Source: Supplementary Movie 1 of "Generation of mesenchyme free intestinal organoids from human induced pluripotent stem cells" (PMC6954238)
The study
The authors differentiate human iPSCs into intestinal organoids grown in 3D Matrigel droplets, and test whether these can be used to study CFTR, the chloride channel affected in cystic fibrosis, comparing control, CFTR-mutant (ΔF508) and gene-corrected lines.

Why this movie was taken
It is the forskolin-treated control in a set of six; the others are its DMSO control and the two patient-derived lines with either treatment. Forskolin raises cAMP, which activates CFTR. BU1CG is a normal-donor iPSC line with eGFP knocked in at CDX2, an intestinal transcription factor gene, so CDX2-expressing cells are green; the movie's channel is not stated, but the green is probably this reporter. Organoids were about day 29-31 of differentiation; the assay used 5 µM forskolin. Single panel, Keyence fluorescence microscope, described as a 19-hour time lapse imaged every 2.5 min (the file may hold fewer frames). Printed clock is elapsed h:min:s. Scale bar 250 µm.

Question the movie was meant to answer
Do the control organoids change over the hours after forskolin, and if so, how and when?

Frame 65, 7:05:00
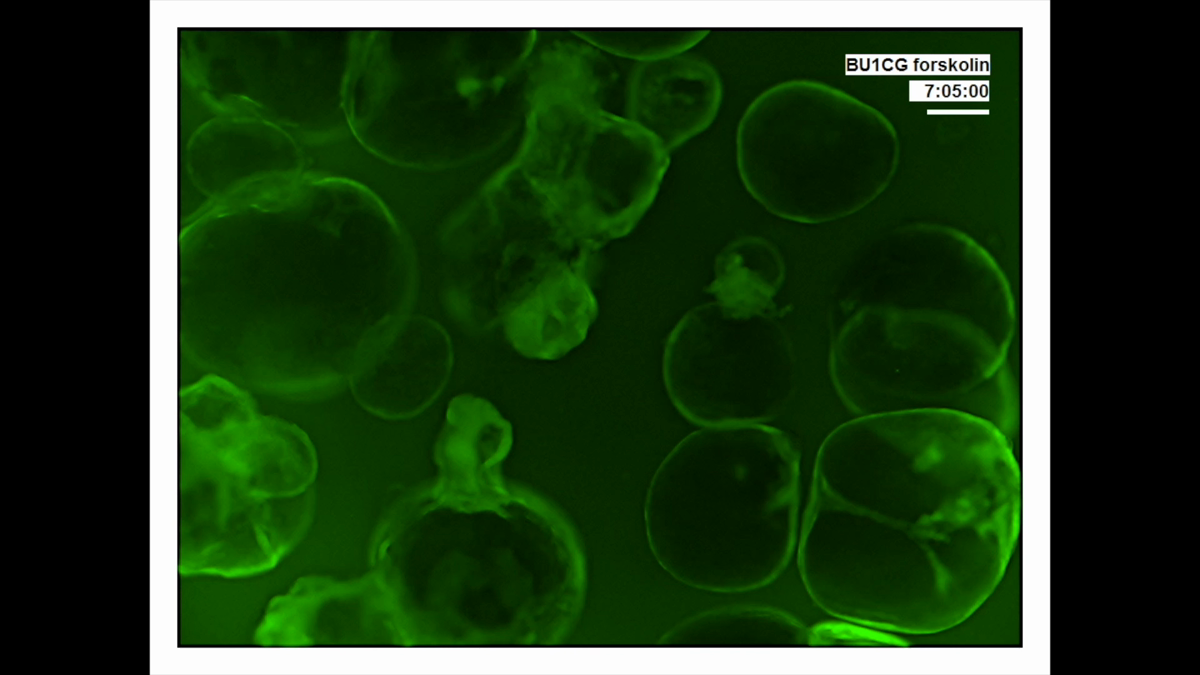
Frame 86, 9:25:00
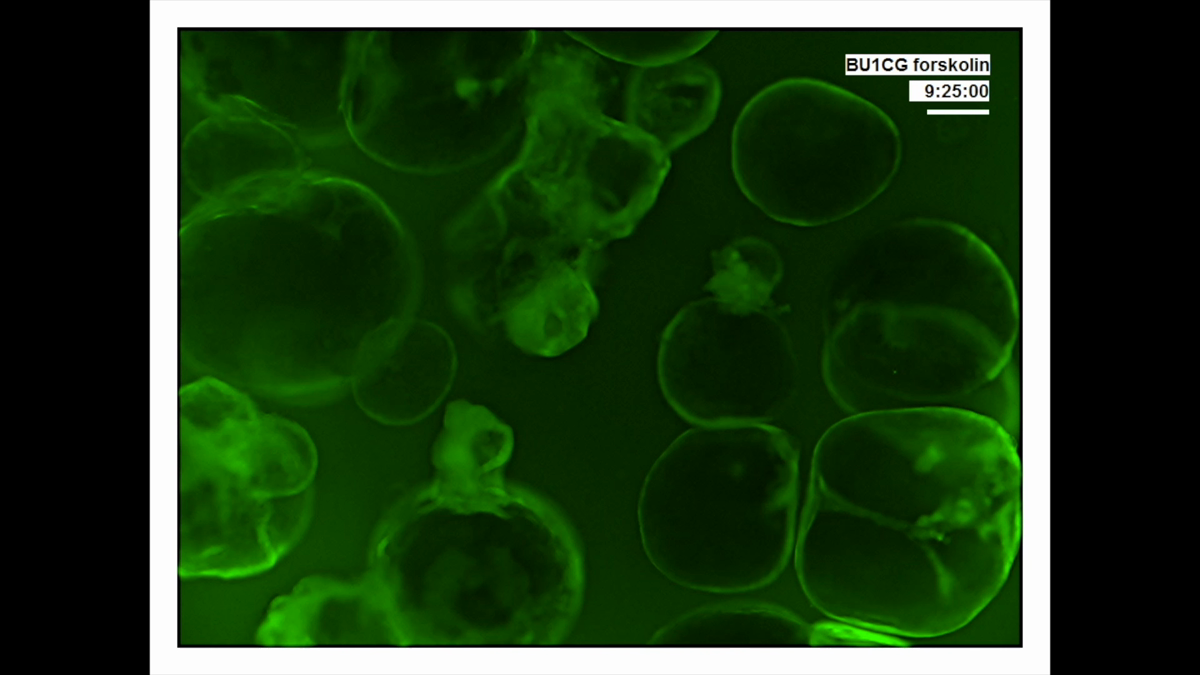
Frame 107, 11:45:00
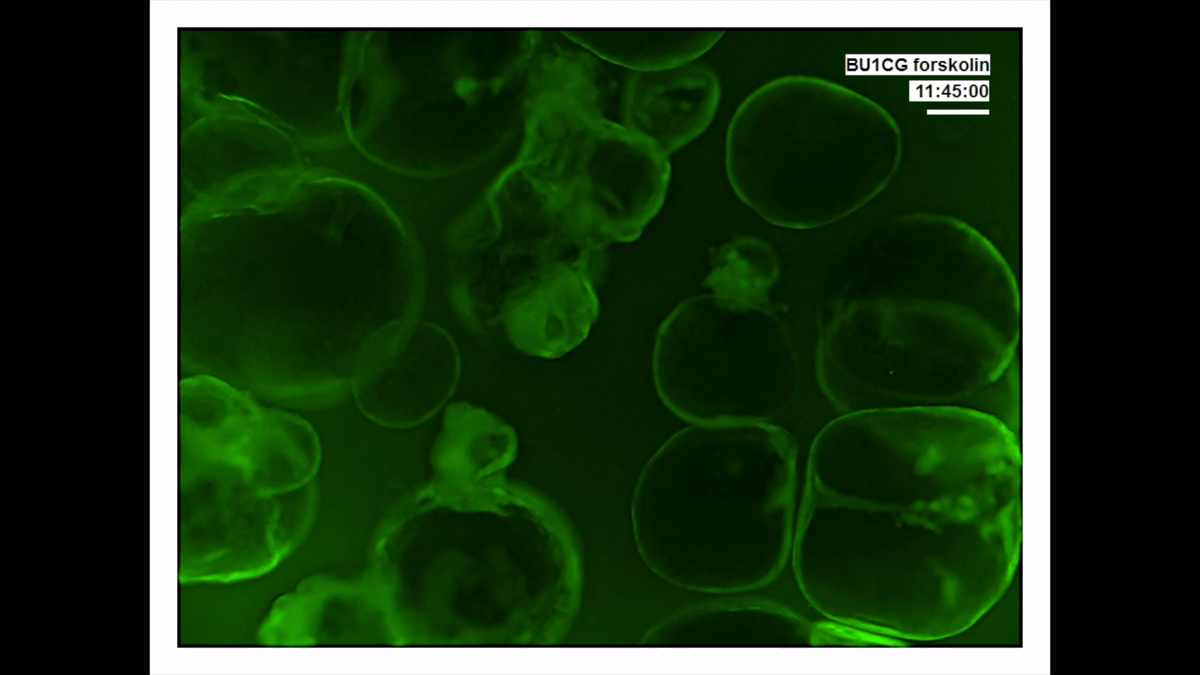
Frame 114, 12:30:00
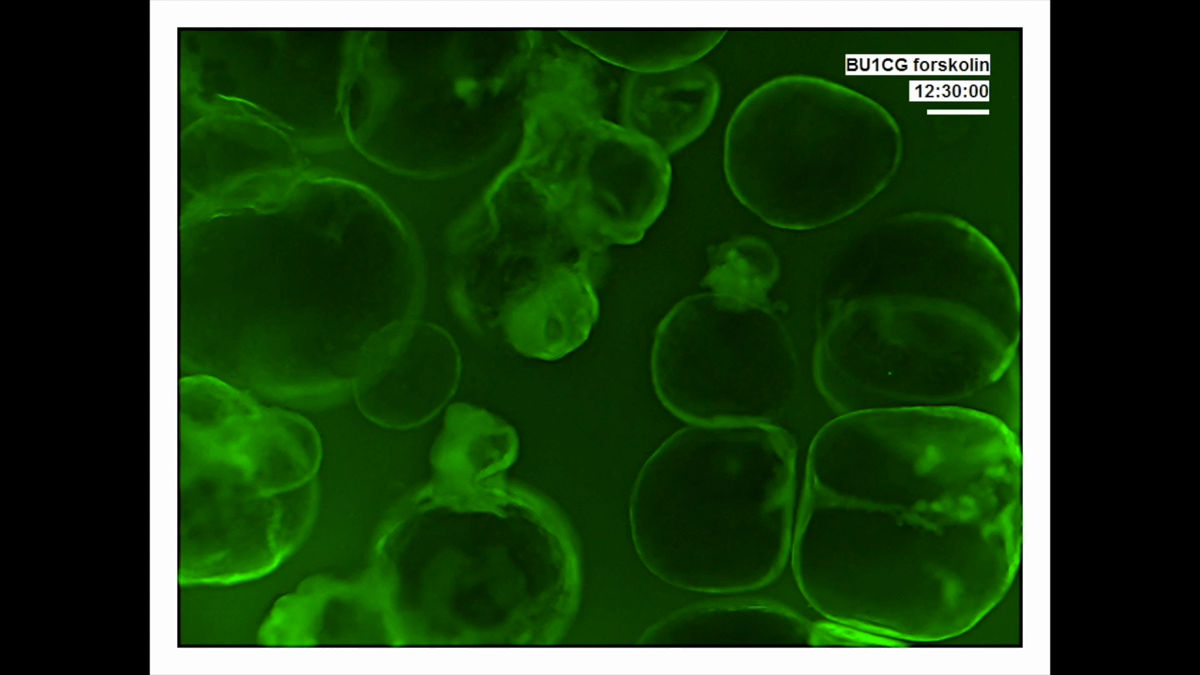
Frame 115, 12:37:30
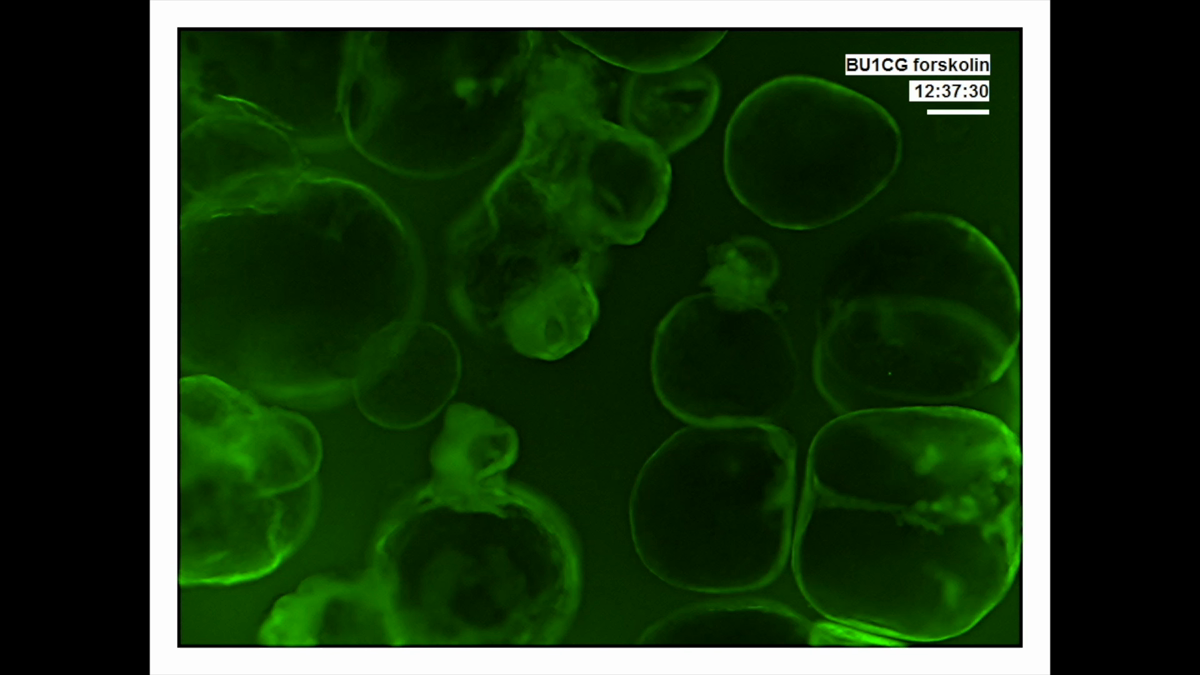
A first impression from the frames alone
Collapsed organoids turn around and re-inflate hours later. After hours of retraction, the lower-left cluster pushes out its free-side lobe, top and lower rim (from about 8-11 h). The central cluster unfolds its indented wall and rounds its chamber (mostly 11-15 h). Outward motion on opposite sides excludes drift. The lower-left cluster's lower rim regains its starting position while its free-side lobe does not, so recovery is by compartment rather than simple elastic rebound. Resealing followed by renewed secretion is the simplest idea; relaxation of a contracted wall or tissue growth is also possible. A single-endpoint assay could miss the reversal entirely.

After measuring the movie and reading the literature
Some deflated gut organoids refill within hours
In this movie two of four shrinking human gut organoid structures turn around and swell again after hours, which a before-and-after size comparison would miss; the cause is untested, and inflate-deflate cycles are already known in other organoids.

Of four structures that clearly retract in this forskolin-treated control, two grow back: the lower-left and central clusters. The tests that would identify the cause (lumenal tracer, 3D volume, secretion or myosin block) cannot be run here.

The lower-left rim retracts 15 px, turns at 6.75 h and is back at its start by about 15 h, while its right lobe regains about a quarter. The central chamber's right wall goes from 47 to 31 px and then to 60 px, past its start. Opposed lower-left edges and rightward chamber motion are not drift. The central bottom lobe is weaker evidence: the top of that cluster moves down about 9 px meanwhile. The chamber's lumen grows after 10.4 h and its wall band thins between 9.4 and 12.5 h, but from 6 to 9.4 h the outline advances while the band thickens, and the lower-left rim band never thins. A small second retraction begins at about 17 h.

Two of five other movies show it once each. In Movie 3 (burned-in RC204-corr forskolin) one organoid falls to 0.68 of its area by 3.9 h, nearly losing its clear lumen, and passes its start at 7.6 h, ending at least 1.5 times larger. In Movie 4 (RC204-corr DMSO) one drops within a 5-min frame and partly refills before shrinking again. Another there, one small organoid in Movie 3 and two structures in the main movie do not recover in the time filmed. So 4 of 8 recover, one only partly. Movies 2, 5 and 6 showed no prior collapse and cannot test this.

Seen: size lost and regained, with lumen re-opening in Movies 3 and 4 and, late, in the central chamber. Inferred: fluid loss and renewed net secretion. Overshoot argues against simple rebound for the chamber and the Movie 3 organoid, not for the lower-left cluster. Resealing after rupture fits only the one abrupt case well; the slow retractions fit a leak or absorption shift equally, and contraction is not excluded.

Fig. 7 plots 0 and 24 h, Supplementary Fig. 7a a few rising time points, and the passages read do not describe collapse, but a reviewer noted "shrinking and growing organoids". The nearest opened paper, PMC7903752, describes sudden collapse and re-expansion in pancreas organoids. PMC8419000, on inflation-collapse in intestinal organoids, could not be opened. What is left as new is narrow: slow, uneven recovery in two clusters of a human intestinal CFTR assay.

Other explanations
1. Wall contraction then relaxation as main driver, about 13%. For: gradual retraction; thickened wall during 6-10 h; unchanged lower-left rim band. Against: the central chamber and the Movie 3 organoid exceed their starting size. Untested: no myosin data.
2. Tissue growth, about 5%. Against: regain in hours, clear lumen (Movie 3), late re-shrinkage. Proliferation not measured.
3. Flattening or focus change, about 5%. Against: opposed rims; Movie 3 lumen closes and re-opens. Parts of the central left wall do change focus, and there is no 3D data.
4. Translation or neighbour pushing, about 2% for the whole finding, but it may explain most of the central bottom-lobe return (cluster top moves down about 9 px). It cannot explain the rightward chamber motion or opposed lower-left edges.
5. Elastic rebound. Cannot by itself exceed starting size (chamber, Movie 3 organoid); not excluded for the lower-left rim, which only regains its start, or the lobe. The first reader's compartment argument does not by itself exclude it.

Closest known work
Nearest opened: PMC7903752 (passages), mouse pancreas (and human cholangiocarcinoma) organoids: inflate, suddenly collapse to about initial size, expand again ("size oscillation"), modelled as secretion, rupture, leak and recovery. Same: shrink and refill cycle. Left as new: human iPSC-derived intestinal organoids in a CFTR swelling assay, collapse over hours rather than sudden in 3 of 4 cases, unequal recovery of connected chambers (2 clusters).
PMC11999871 (passages): intestinal organoid shape versus lumen inflation/deflation; not spontaneous refilling in the passages read.
PMC8419000 (Tallapragada 2021, "Inflation-collapse dynamics..." in intestinal organoids; not in the open collection): title only; may already contain this, which lowers the novelty.
PMC6954238 peer review: shrinking and growing noticed in these movies.

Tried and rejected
Call-14 Movie 3 segmentation hollowed the lumen and cut the top: discarded for checks, where 41 of 224 frames failed and were interpolated. Call-30 Movie 3 rate was invalid (zeros): replaced by a check. Chamber lumen masks for 3.1-9.4 h leaked: not used, so the lumen trough time is unknown. Line on the central left wall at y=240: retraction with no recovery. Several neighbour lines in Movie 3 mis-tracked: not used. Dark-area ratio in Movies 5 and 6 rose 31% and 42%: unvalidated threshold, so I do not claim those organoids were unchanged. Scale bar not recovered (label box found), so values stay in px. Central bottom lobe: demoted because of cluster translation.

